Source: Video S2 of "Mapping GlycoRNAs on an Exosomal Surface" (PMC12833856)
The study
The authors develop chemical labelling to look for RNA and glycans on the surface of exosomes from skin keratinocytes, and use enzyme treatments to ask whether these surface molecules matter for how macrophages handle the exosomes.

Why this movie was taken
It is one of four live-cell confocal movies of murine proinflammatory macrophages incubated with murine keratinocyte exosomes stained with ExoGlow membrane dye. By file order this is the control with exosomes not treated with PNGase F (an enzyme that removes N-glycans); its partner shows PNGase F-treated exosomes, and the other two concern RNase A. Which of the four this is cannot be confirmed from the frames. Single panel: grey is transmitted light; red is presumably ExoGlow (the colour is not stated). The printed clock runs from 01:19:40 to 01:49:34 (h:min:s), about 6 s per frame over 300 frames; what time zero marks is not stated. Scale bar 10 µm according to the figure caption.

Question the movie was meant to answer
Does the exosome signal associated with the macrophages change over time, and where is it relative to the cells?

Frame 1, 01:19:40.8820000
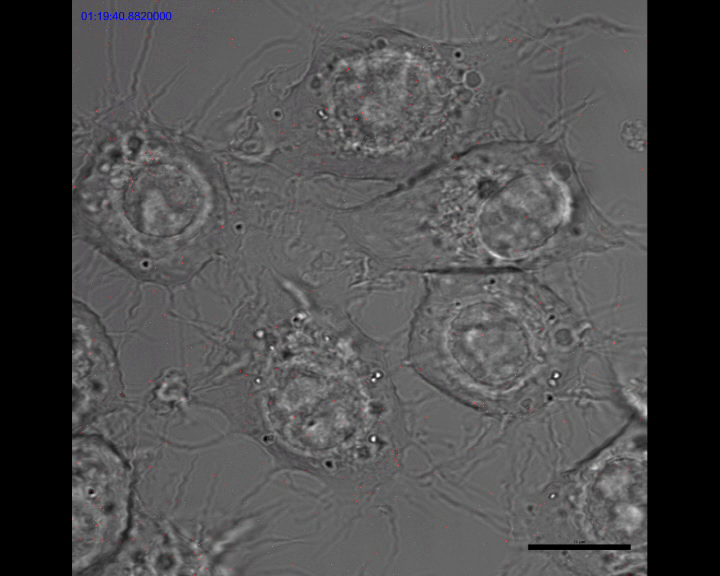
These are proinflammatory macrophages, phagocytes that sample their surroundings through ruffles, fine protrusions and endocytosis, here given exosomes shed by keratinocytes. Exosomes are membrane vesicles of roughly 30-150 nm, too small to resolve, so each can appear only as a spot of ExoGlow, the dye in its membrane. In other systems, macrophages bind exosomes through surface receptors that can recognise proteins, lipids or glycans, then internalise them into endosomes that mature toward lysosomes. Uptake would be expected to gather ExoGlow into brighter, moving clusters, often near the nucleus. The experiment asks whether surface glycans and RNA affect this handling; this movie is probably the control with N-glycans intact.

The macrophages look alive and adherent: they are spread flat, with intact nuclei, granular organelle-rich cytoplasm around them, and round vacuoles or droplets whose contents transmitted light cannot identify. Thin fibres extend across the substrate, either exploratory filopodia or retraction fibres. ExoGlow is sparse, in tiny dots, but it is not evenly spread: dots are densest beside the left cell's nucleus, moderately dense over the other cell bodies and rare on bare substrate. Some vesicles may therefore already be bound or taken up, although autofluorescent granules could give a similar pattern. No cell outline is labelled yet. Some dots may be detector noise, and a single plane cannot separate surface-bound from internalised vesicles.

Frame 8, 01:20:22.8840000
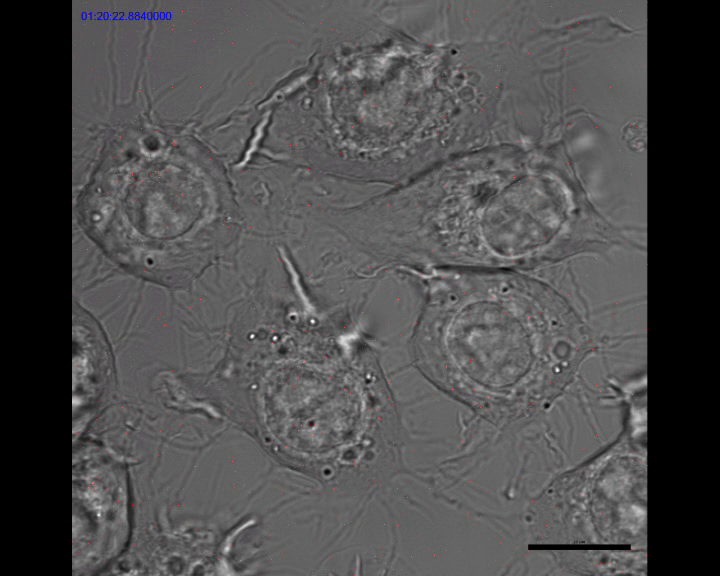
The macrophages are ruffling: in 42 s they throw up folds of membrane at their edges while nuclei and cell bodies stay almost in place. A fold rises between the upper and left cells within about 12 s, then lengthens into a sharp ridge. The central macrophage sharpens the projection at its top and raises another ruffle at its upper margin, while the crumpled tuft beside it stretches into a fold. In macrophages generally, branched actin growing under the membrane drives such folds, and some close into macropinosomes; no closure is visible here. Many substrate fibres hold their positions, so those are probably anchored. Vacuoles and droplets shift by small steps, consistent with jostling or motor transport.

ExoGlow does not rise overall, but it keeps returning to the same places: over the upper edge of the left cell's nucleus, and at two spots about 5 µm apart along the lower margin of the lower-right cell. Single dots flicker every 6 s, as a very dim source would, yet neighbouring cytoplasm stays nearly blank. These fit small groups of exosomes, bound or already internalised, with autofluorescent granules as the alternative. Ruffling has not yet added visible load.

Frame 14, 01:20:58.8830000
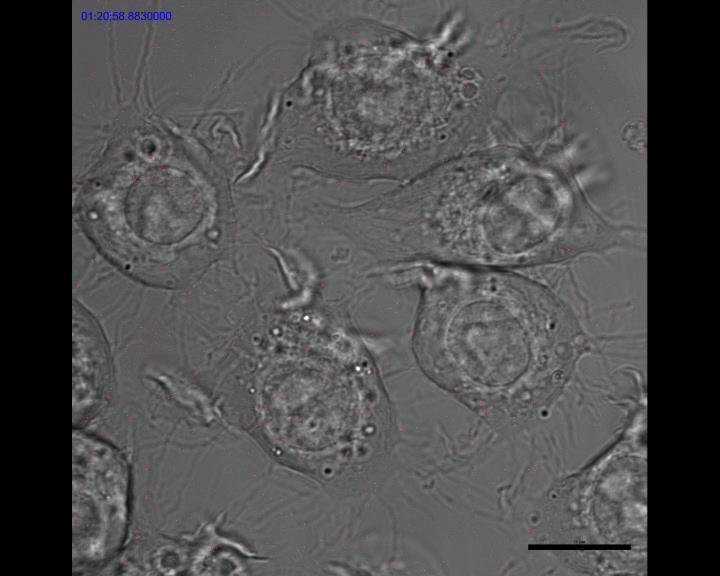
Ruffling continues, and individual folds now complete part of their cycle within 36 s. The central macrophage swings its upper-margin ruffle outward as a thin, out-of-focus sheet, so probably lifted off the substrate, then largely loses it. Its upper projection stays straight for about 20 s before bending into a curved fold. Meanwhile the upper macrophage raises a new ruffle at its upper margin, and the corner where the two right-hand cells meet splits into parallel folds. This turnover probably reflects branched actin assembling in some places while older folds collapse. Such folding could trap fluid and any vesicles in it, but I see no ruffle seal into a macropinosome.

In the left macrophage, a dark droplet or vesicle travels about 2.3 µm along the lower periphery in pauses and jumps, which favours motor transport over jostling for that organelle.

ExoGlow remains sparse and flickering, but its few sites are stable: the patch at the left nucleus's upper edge and the two spots on the lower-right cell's lower margin all persist, without growing. They are small, lasting accumulations held by those cells, not new uptake tied to the ruffles.

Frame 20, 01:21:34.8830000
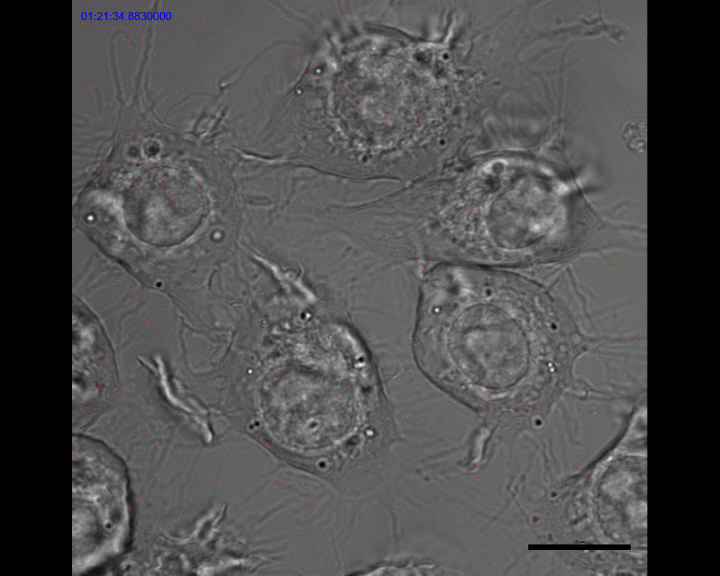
The macrophages are pulling back some ruffles while building others, so their sampling surface is being redistributed. The upper macrophage's long ridge toward the left cell bends, fades and is gone within about 30 s; the lower-right cell shortens the folds at its shared corner to a small stub. That cell also raises a new blade below its lower margin, visible within 12 s. Probably actin support is lost at old folds as branching restarts elsewhere.

In the upper-right cell, a round vacuole appears between the nucleus and the ruffling upper margin by 01:21:10 and persists. It could be a new macropinosome, but no fold closes into it, and an existing vacuole moving into focus would look similar.

The left cell's droplet reverses: it now runs about 3.4 µm back along the periphery, away from where it was heading. Such back-and-forth runs strengthen the case for motor transport, probably with opposing motors or microtubules of mixed polarity.

ExoGlow keeps its few sites at the left nucleus and the lower-right cell's lower margin. It does not spread along cell margins, and the vacuole gains no lasting signal.

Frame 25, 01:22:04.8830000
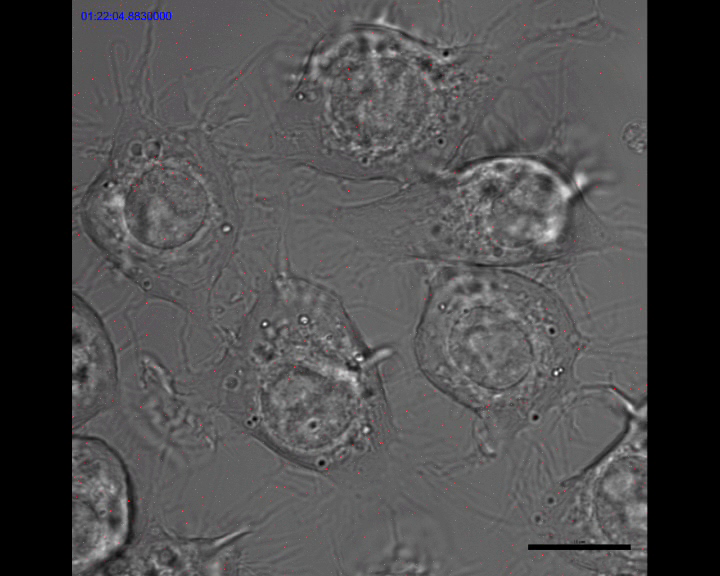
The upper-right macrophage thickens its blunt right end: from about 01:21:40 a bright, steep edge rises around the nucleus where the cell had been low and ruffled, probably as cortical tension pulls the cell body up from its lamella. Its vacuole loses its clear outline as this happens, so that change may be height or focus and not vacuole fate.

Elsewhere upright folds are laid down while new ones rise. The central macrophage flattens its upper projection within about 12-18 s into a broad, thin sheet, so this fold seems to spread into lamella rather than simply retract. By 01:21:52 it has also pushed a blade from its right margin, which then lengthens. The crumpled fold between the left and central cells fades, and the lower-right cell's blade opens into a thin loop. At the edge of the field, another macrophage extends a fold. Dark patches line up beneath the upper macrophage's ruffled margin; they could be vacuoles or gaps between folds.

The left cell's droplet turns again, drifting about 1.2 µm back in 30 s. ExoGlow keeps its patch at the left nucleus and rises slightly around the left cell, with the faintest trace along cell margins.

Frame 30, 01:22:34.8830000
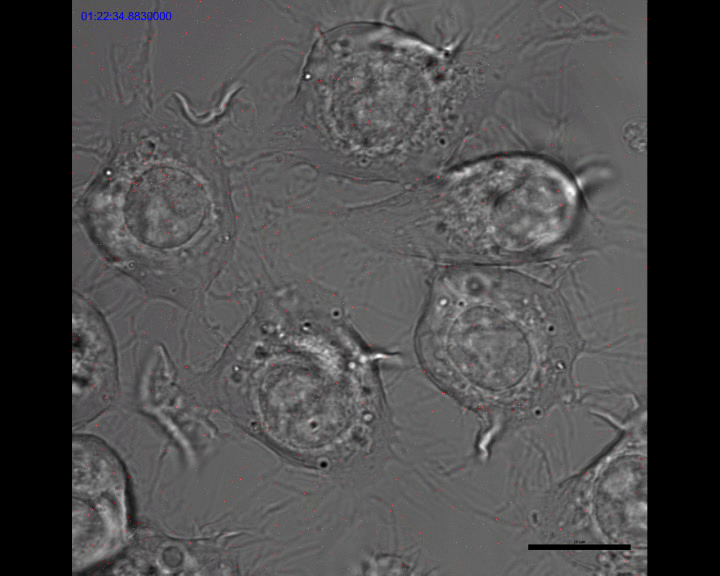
The macrophages keep rebuilding their sampling surface, and the lower-right cell now also shows a reorganised vacuole region. Several dark patches between its nucleus and upper margin give way, by about 01:22:22, to one round vacuole roughly 2 µm across, which then gains a clearer rim. Homotypic fusion of smaller vacuoles or macropinosomes would do this, but I see no membranes merge, and movement through focus remains possible.

That cell's loop below its lower margin narrows within 6 s into an upright blade that persists. A new wavy ruffle rises between the left and upper macrophages from 01:22:16, reaching about 7 µm across within roughly 12 s, probably driven by branched actin. The crumpled fold between the left and central cells thickens into blades again, so its earlier fading was not final collapse. The upper-right cell keeps its thick, steep right end.

ExoGlow stays at the left nucleus's upper edge and at the lower-right cell's lower margin, where one of the two spots is now the stronger. Neither the vacuole nor the new ruffles gain lasting signal, so any fluid uptake here carries no detectable exosome load.

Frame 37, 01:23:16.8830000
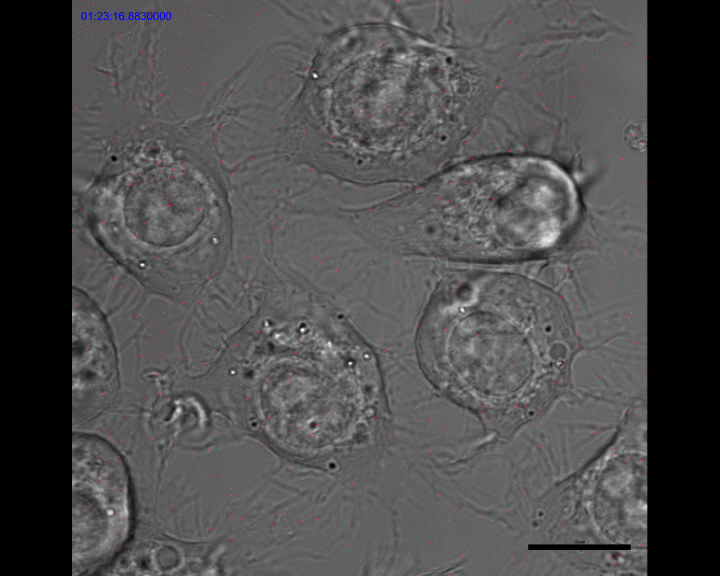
The macrophages have swung toward ruffle collapse. The wavy ruffle between the left and upper cells curls up within about 12 s and is largely gone by 01:23:04. The central cell's right-hand blade shortens away over a similar time, and the upper cell's bright ridge fades to a smooth margin. The lower-right cell lays its lower blade down, leaving a thin sheet there. Probably actin branching at these folds has lost out to disassembly.

A round vacuole about 2 µm across becomes clear near the lower-right cell's right margin by 01:22:52. A similar vacuole lay there at the start of the movie, so this is more likely an existing compartment returning to focus than a new macropinosome. Similar rounded outlines emerge beside the upper cell's collapsing ridge; I see no fold seal there. The fold between the left and central cells curls into an arch, a shape compatible with a macropinocytic cup, though it stays open.

ExoGlow holds its sites at the left nucleus and the lower-right cell's lower margin while a faint background builds over cells and substrate. These vacuoles carry no lasting signal, so the dye is not arriving through them.

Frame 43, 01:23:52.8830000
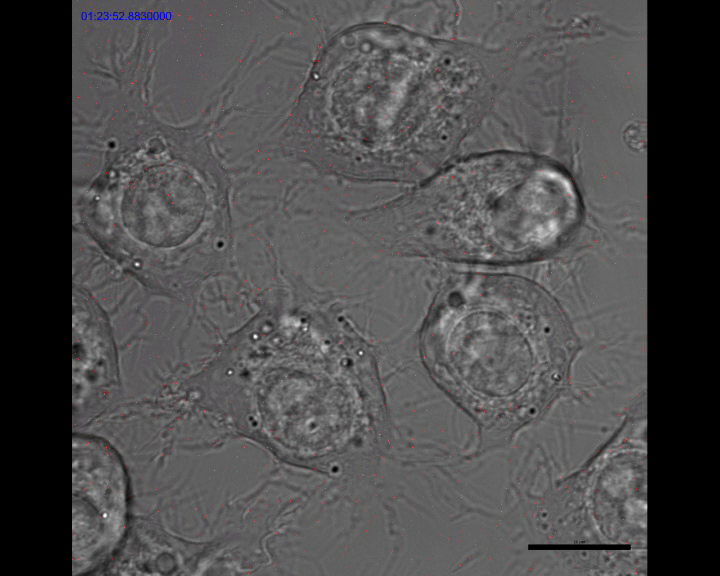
The macrophages mostly finish the collapse begun earlier, and the arch between the left and central cells fails the macropinosome test. It shrinks to a crumpled knot within about 12 s and leaves only a low granular tuft, with no clear vacuole left behind, so this fold probably folded down rather than sealing around fluid. The upper-right cell likewise loses the blades at its upper right corner by about 01:23:34, leaving thin fibres. Protrusion shifts instead to the upper cell's top surface, where a bright ridge crosses the nucleus from about 01:23:22, fitting a dorsal ruffle; a cell at the lower edge of the field also sends out a thin wavy margin.

The upper cell now shows round vesicles, about 1 µm across, beneath the margin where its ridge collapsed, and a round vacuole sharpens above the left nucleus. The former fit macropinosomes, though movement into focus is equally possible. The lower-right cell's right-hand vacuole dims after 01:23:46, most simply by leaving focus again.

ExoGlow begins to collect on the new tuft, at over twice the level on open substrate, and faintly along cell margins. Exosomes sticking to exposed membrane would do this, without any need for a sealed vesicle.

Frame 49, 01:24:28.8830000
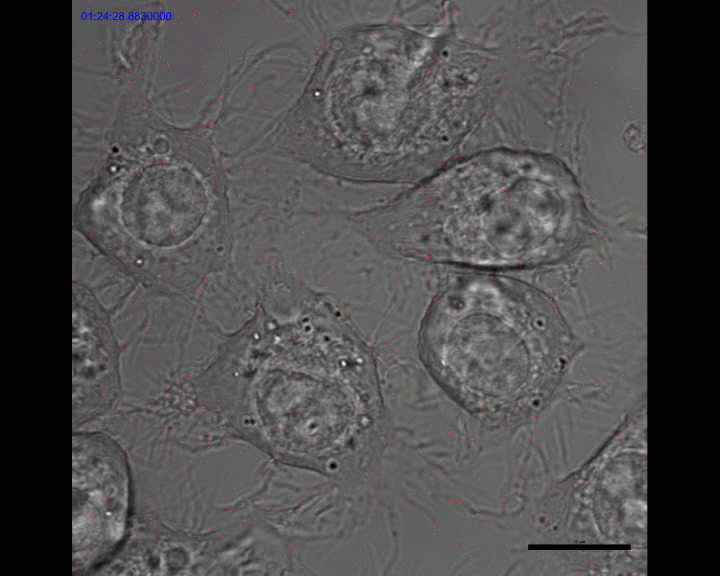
The upper-right macrophage is flattening its blunt, thick right end: over about 30 s the steep optical edge there fades in steps, the nucleus with its dark nucleoli becomes clear, and the margin draws out into a thin point about 1-2 µm further right. The cell probably relaxes cortical tension at this end while actin pushes a low lamella outward, though a small change of focus could contribute. Its lower margin, facing the lower-right cell, becomes more sharply contrasted.

The lower-right cell does the opposite at its base, withdrawing the thin sheet below its nucleus by about 01:24:10 and leaving fine fibres that fit retraction fibres. The cell at the lower edge of the field folds its wavy margin into short blades, which fade by 01:24:22, as the upper cell raises a new fold at its upper right margin.

ExoGlow now traces several cell margins faintly and strengthens on the tuft beside the central cell, to about three times the open-substrate level, while the lower-right cell keeps its marginal spot. Dots still flicker one by one, but their positions outline membrane, so exosomes or their dye are gathering at the cell surface rather than in the cytoplasm.

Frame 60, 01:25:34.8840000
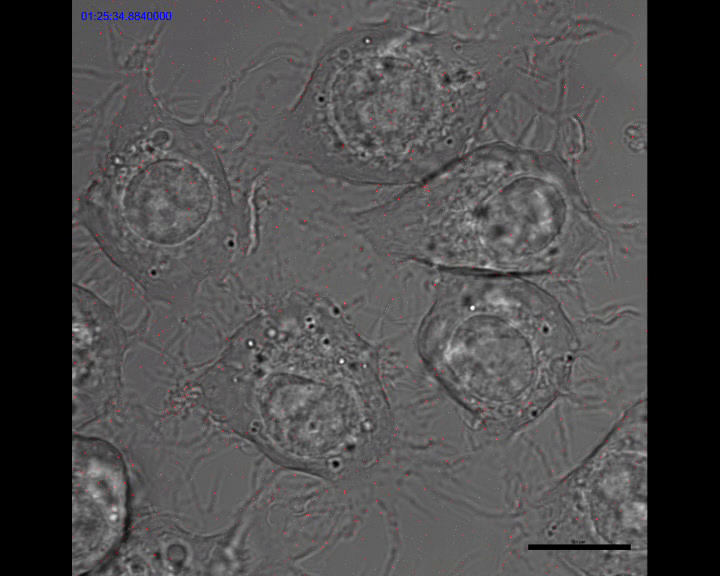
The macrophages now gather ExoGlow along their margins: the dye outlines the central, upper-right, lower-right and left cells, and the field carries about twice the signal it had in the first minute. The central cell's tuft is the brightest patch of folded membrane, more than three times the open substrate. Individual dots change every 6 s because the signal is dim, but together they follow the membrane, so exosomes, or dye passed from them, are probably accumulating at the surface. No dye-filled compartment moves inward.

Ruffle building also resumes over the gaps between cells. Beside the left cell's right margin a short fold appears by 01:25:04 and lengthens within about 30 s into an upright blade roughly 8 µm long. The upper-right cell raises another near its upper right margin, while its thick end keeps thinning, so that flattening was a sustained change. The upper cell extends its ridge until 01:24:40, then lays it down. Below the central cell, a straight blade bends into a loop by 01:25:22, then fades to a faint sheet; a cup is possible, but no vacuole follows. Local actin branching and disassembly would explain this cycling. The central cell loses its upper projection and draws a straight edge toward the tuft.

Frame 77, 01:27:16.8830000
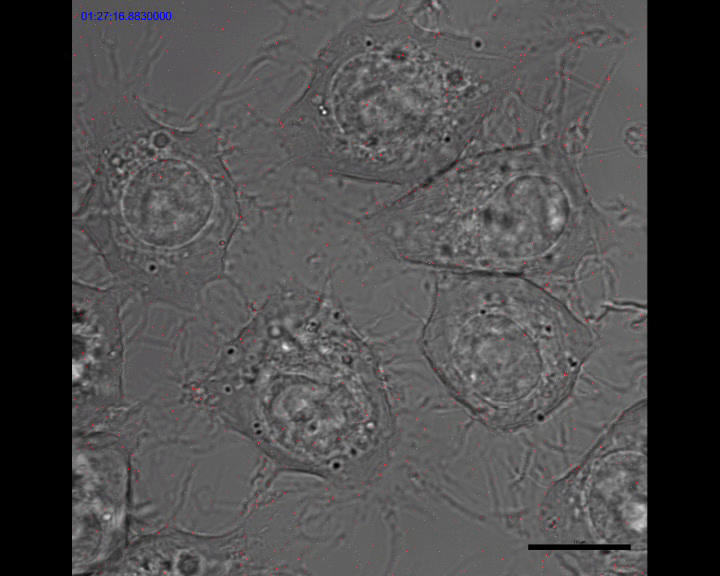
Two thick macrophages flatten over these 102 s. The lower-right cell loses its bright, steep shading by about 01:26:10, and its right margin draws out roughly 2 µm into a point. The rounded cell at the lower left edge follows later and faster: its heavy rim thins mainly after 01:26:40. Probably cortical tension relaxes as low lamellae push outward; focus could contribute, but the cells change at different times. The left cell's 8 µm blade folds back onto its own margin and is largely gone by 01:26:40.

The central cell sends a droplet into its thin left lamella by 01:26:28, where it stays, while a bright droplet nearby turns dark as it moves along the margin, consistent with movement through focus. In the upper cell, dark patches give way to a round vacuole by 01:26:28; fusion is possible, though unseen.

ExoGlow keeps building at the cell edges, which now stand out several-fold above the lower-right cell's nucleus, and it also marks fibres and thin sheets between cells. The central cell's tuft and the lower-right cell's marginal spot remain its brightest patches. The dye therefore follows exposed membrane; no loaded compartment moves inward.

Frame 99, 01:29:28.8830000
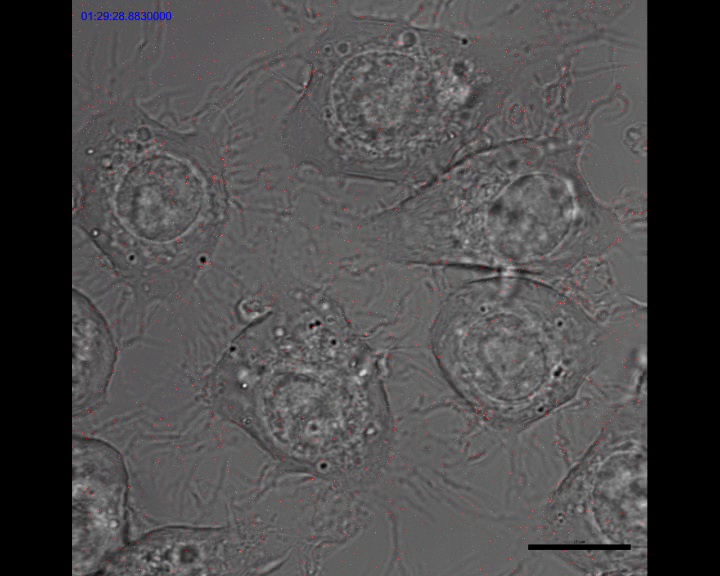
The macrophages are moving their sampling folds onto their upper surfaces and shared borders as some margins pull back. A bright ridge crosses the upper cell beside its nucleus from about 01:27:40 and breaks down by 01:29:28, fitting a dorsal ruffle. Round vacuoles, up to roughly 2 µm across, become clear near that cell's upper margin after 01:28:22; they may be macropinosomes, but no ridge seals into them. The central cell grows a small upper-left fold that curls by 01:29:28 into an open, cup-like ring about 3 µm wide. A bright fold also persists where the two right-hand cells meet.

The cell at the left edge trades its straight side for a rounded one, mostly within the first 40 s, and the left cell withdraws its right margin by about 1 µm, leaving fibres. Cortical contraction and lost adhesion would probably do both.

ExoGlow still climbs along the margins, most strongly where the upper and upper-right cells meet and over the fibres and thin sheets beside the upper-right cell. The central cell's tuft gives up part of its signal as it flattens, so its dye was tied to folded membrane there; I see none of it travel inward. The lower-right cell's marginal spot brightens.

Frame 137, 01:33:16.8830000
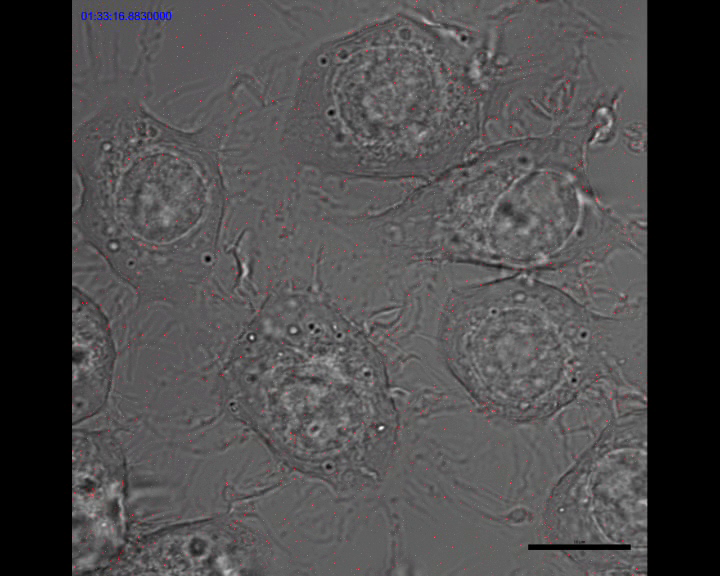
The macrophages and the membrane around them reach their brightest ExoGlow labelling, about four times the first-minute level near 01:32. Margins, fibres and thin sheets are marked, and the lower-right cell's marginal spot is one of the brightest patches. Open substrate and even nuclei brighten too, so part of the rise is diffuse: exosomes or free dye above and below the plane, or stuck to the glass, would add this. Surface accumulation is clear, internalisation is not.

Tall folds also rise over the upper surfaces, many then flattening. The rounded cell at the lower left builds a bright, steep ridge by 01:30:46, which breaks into blades and blurred sheets by 01:33:16. The upper cell raises a long blade beside its nucleus by 01:31:22 and lays it down after 01:31:58, as its outline tightens into straight sides. Branched actin probably lifts these folds, and cortical tension then straightens the edges. The central cell similarly raises a blade by 01:31:22 and loses most of it within 36 s.

The central cell's ring closes its outline by 01:29:46, shrinks by 01:30:04 and is gone by 01:30:46. I see no vacuole inherit its position, so it probably collapsed, though sealing and moving out of focus cannot be excluded. The bright fold between the two right-hand cells fades late, while new folds curl beside the upper-right cell and between the left and central cells.

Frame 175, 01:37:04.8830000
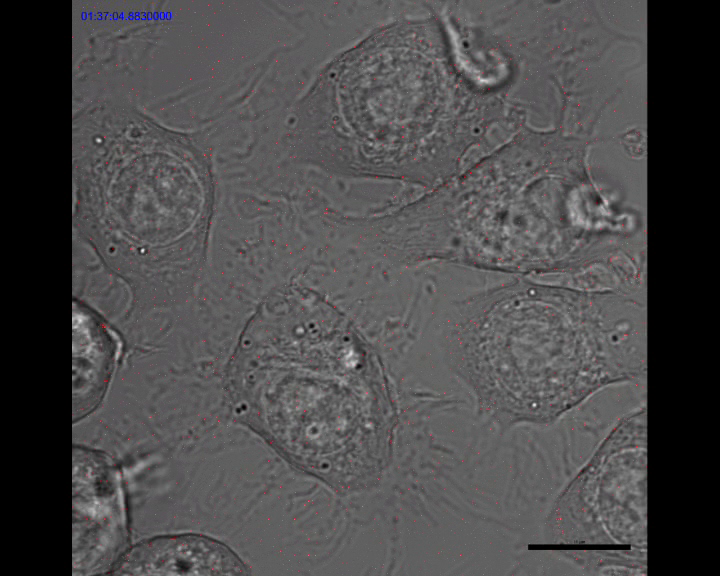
Three macrophages at the left and lower edges of the field round up while two neighbours build their tallest folds so far, so contraction and protrusion are set cell by cell. The lower-left cell smooths into a thick, dark-rimmed dome by 01:34:34, the left-edge cell by 01:35:46, and the bottom cell draws in its thin margin by 01:36:28. Probably actomyosin tension rises as adhesion weakens; the staggered timing argues against focus alone.

The upper cell's knot at its upper right margin opens by 01:35:10 into an upright blade, then lengthens to about 8 µm and hooks over by 01:37:04. The upper-right cell folds its right end into a ring-like mass about 6 µm wide, mostly after 01:35:46. Both shapes resemble macropinocytic cups, but neither visibly closes. The curled fold between the left and central cells vanishes by 01:35:46 without leaving a clear vacuole.

ExoGlow falls on the open substrate but stays on cell borders, and small bright patches emerge along the upper cell's top margin. The left-edge cell gathers dots from about 01:36:10; that group disperses after 01:36:52, while its margin stays brighter than open substrate. Exosomes or their dye thus remain at cell surfaces as the diffuse part declines.

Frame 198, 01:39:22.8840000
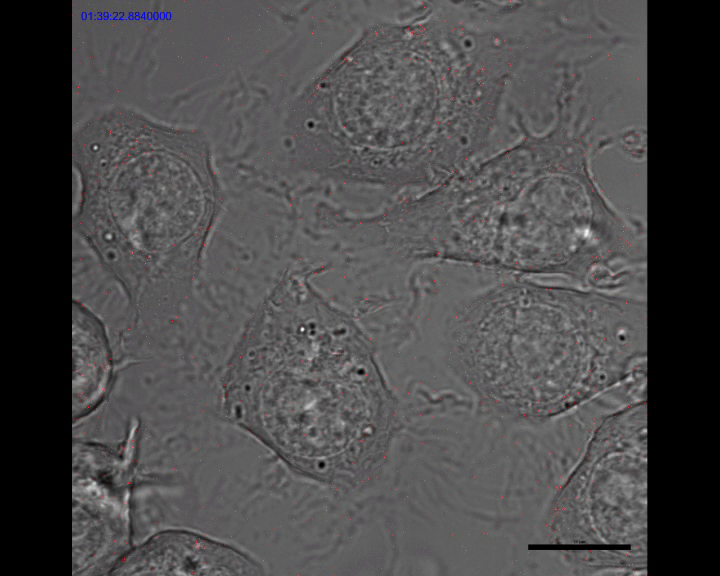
The macrophages fold down the two tall cup-like ruffles, while rounded neighbours start to protrude. The upper cell's hooked blade shortens by 01:37:52, breaks into a knot by 01:38:16, and leaves small rounded profiles that could be macropinosomes or folded membrane. The upper-right cell's ring shrinks to a ridge, then a small bright tuft, so most of it probably collapsed; I see neither cup seal.

The left-edge cell throws out curved blades by 01:37:28 that flatten into a thin sheet and are nearly gone by 01:38:58. The lower-left cell then raises a blade about 5 µm long. Rounding therefore does not shut off protrusion, probably because local actin branching persists under cortical tension.

ExoGlow now draws thin, continuous outlines around the cells, with compact patches on them: on the left-edge cell's right margin from about 01:37:10, and along the upper cell's top and upper-left margins. Such patches suggest exosomes clustered at the surface or just beneath it; one plane cannot say which. Labelling of the substrate drops as its fibres blur, so the plane has probably risen off the glass, and the fall in total signal need not mean that exosomes are lost.

